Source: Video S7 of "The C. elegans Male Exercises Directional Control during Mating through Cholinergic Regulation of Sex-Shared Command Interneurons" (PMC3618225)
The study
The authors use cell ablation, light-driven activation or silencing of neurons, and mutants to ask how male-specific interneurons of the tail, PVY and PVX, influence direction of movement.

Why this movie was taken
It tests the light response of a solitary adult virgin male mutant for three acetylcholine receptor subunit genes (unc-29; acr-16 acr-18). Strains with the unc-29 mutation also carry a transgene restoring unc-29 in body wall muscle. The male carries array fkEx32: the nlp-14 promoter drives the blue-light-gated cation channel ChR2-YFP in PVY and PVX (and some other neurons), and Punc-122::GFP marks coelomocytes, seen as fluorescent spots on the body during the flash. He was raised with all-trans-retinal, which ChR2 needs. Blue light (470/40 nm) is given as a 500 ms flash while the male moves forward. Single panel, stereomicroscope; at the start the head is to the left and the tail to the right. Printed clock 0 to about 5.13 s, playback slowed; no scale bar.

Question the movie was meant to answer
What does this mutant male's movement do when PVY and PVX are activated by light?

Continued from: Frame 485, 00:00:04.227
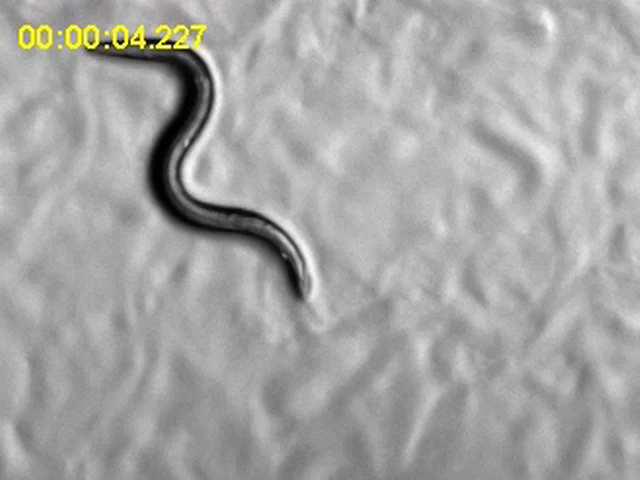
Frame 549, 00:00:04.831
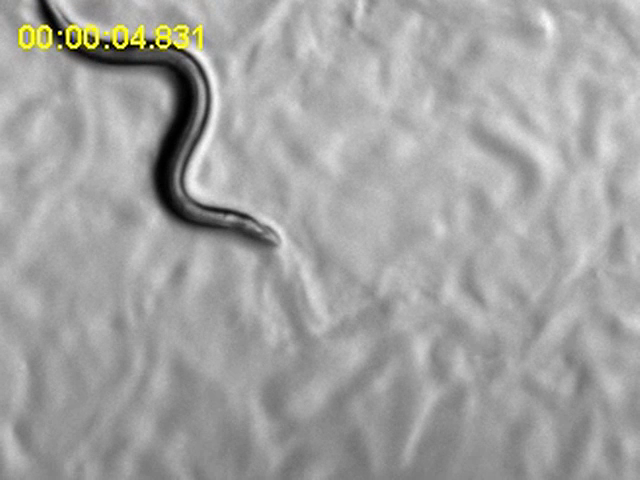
The male keeps crawling forward for about 0.6 s after the second flash, so renewed PVY/PVX stimulation has produced no delayed backing either. Coelomocyte GFP is gone by clock 4.287, so the light is off and ChR2 should have closed. His tail then follows the track headward in steady steps, covering roughly 14 percent of body length in 0.6 s, somewhat faster than over the same period after the first flash. It is drawn through the rearmost bend, leaving its groove empty in the lawn, while the bends ahead hold their place.

His head swings to the opposite side as it advances and reaches the edge of the field. The head circuit is still alternating, and probably AVB/B-type drive still passes each bend tailward.

No slowing follows the light this time, unlike the slow spell after the first flash, so that slowing was not a reliable consequence of PVY/PVX activation. Two flashes without an early or late reversal fit lost nicotinic transmission to the backing circuit, but movement alone still cannot exclude weak ChR2 drive.

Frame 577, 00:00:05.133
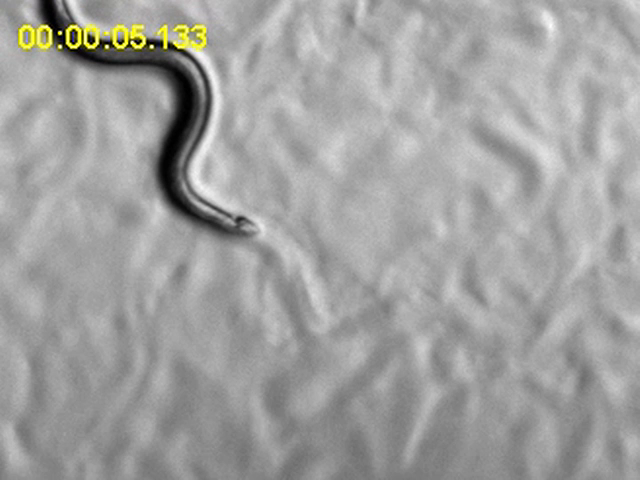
The male is still crawling forward when the record ends, about 0.8 to 0.9 s after the second flash, so neither round of PVY/PVX stimulation has produced backing in the time recorded. His tail follows the track headward by about 5 to 6 percent of body length in 0.3 s, a little slower than just before but without a stop or backward slip. The rearmost bend opens as his tail is drawn through it, and no tail-initiated wave appears, so AVB/B-type drive probably still dominates. More of his front end has left the field, so the head rhythm can no longer be followed.

For this mutant male, then, forward crawling persists through two flashes. In the companion Video S3, a male with the same ChR2 array but without these receptor mutations reverses in both of his flashes within about a quarter of a second. The contrast fits a nicotinic step, probably onto AVA, being needed to turn PVY/PVX activity into reversal. Sustained crawling argues against general paralysis, but only checks on ChR2 drive in this strain can exclude weak activation, and the movie does not show which subunit matters.

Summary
In *C. elegans*, AVB and B-type motor neurons mainly drive forward crawling, while AVA and A-type neurons drive backing. PVY and PVX are cholinergic male tail interneurons [PMC4769160] wired toward AVA, so exciting them could switch a male into reverse. This mutant male crawled forward throughout, his tail covering roughly 0.9 body length of track in 5.13 s. His head laid down new bends, which stayed nearly fixed on the agar as his body slid through them, so waves ran from head to tail.

Coelomocyte GFP marks two blue-light periods, when ChR2 should have depolarized PVY and PVX: from about 1.03 to 1.51 s, and from about 3.74 to 4.23 s. He neither stopped nor backed during either. His pace varied on its own: about 1 percent of body length per 0.06 s at first, a near-stall at 0.8–0.9 s before any light, about 1.2 percent in the first flash, a drop to roughly half that around 2.5–2.9 s, and about 1.4 percent in the second flash. He then continued forward to the end. Neural activity is inferred from movement throughout.

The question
During light activation of PVY and PVX, this male keeps moving forward and does not reverse. The movie answers clearly for behaviour: frames at 1.027–1.510 s and 3.744–4.227 s show the body and tail coelomocytes moving headward during light. Frames at 1.570–3.683 s and 4.287–5.133 s show no delayed backing. In the companion Video S3, a male with the same array but without these receptor mutations stops and backs within about 0.1–0.25 s of light onset, in both flashes. A male raised without retinal (Video S4) keeps going forward, as this mutant does.

It answers only partly for mechanism. The result fits a requirement for nicotinic receptors between PVY/PVX and the backing circuit, probably on AVA, where ACR-16 supports acetylcholine currents and reversals in other work [PMC12507281]. However, it shows one male and no PVY/PVX recording. Weak ChR2 drive or a specific backing defect remains possible, and the movie cannot say which subunit matters.

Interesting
1. Neither flash produced a pause, and he moved at least as fast in the light as when cruising in the dark. PVY/PVX drive may therefore fail to inhibit forward crawling as well as fail to start backing, or ChR2 drive may be weak. I am confident of the continued movement, but not of its cause. Calcium imaging of PVY, AVA and AVB during activation, with graded light, would test this.

2. Forward rhythm continues although neurons lack UNC-29 and the animal lacks ACR-16 and ACR-18. These subunits are probably not essential for basic forward rhythm, though other receptors may compensate. I am moderately sure. Comparing speed, wave frequency and touch-evoked backing in mutants and wild-type males would test it, including whether the backing pathway works.

3. The male nearly stalled during a head swing just before the first flash, then slowed again around a deep head bend about 1 s after it, but not after the second flash. Slow spells are therefore probably spontaneous and tied to head bending; my confidence in any light link is low. Aligning speed to head-bend phase across many dark and lit periods, with and without retinal, would separate the two.

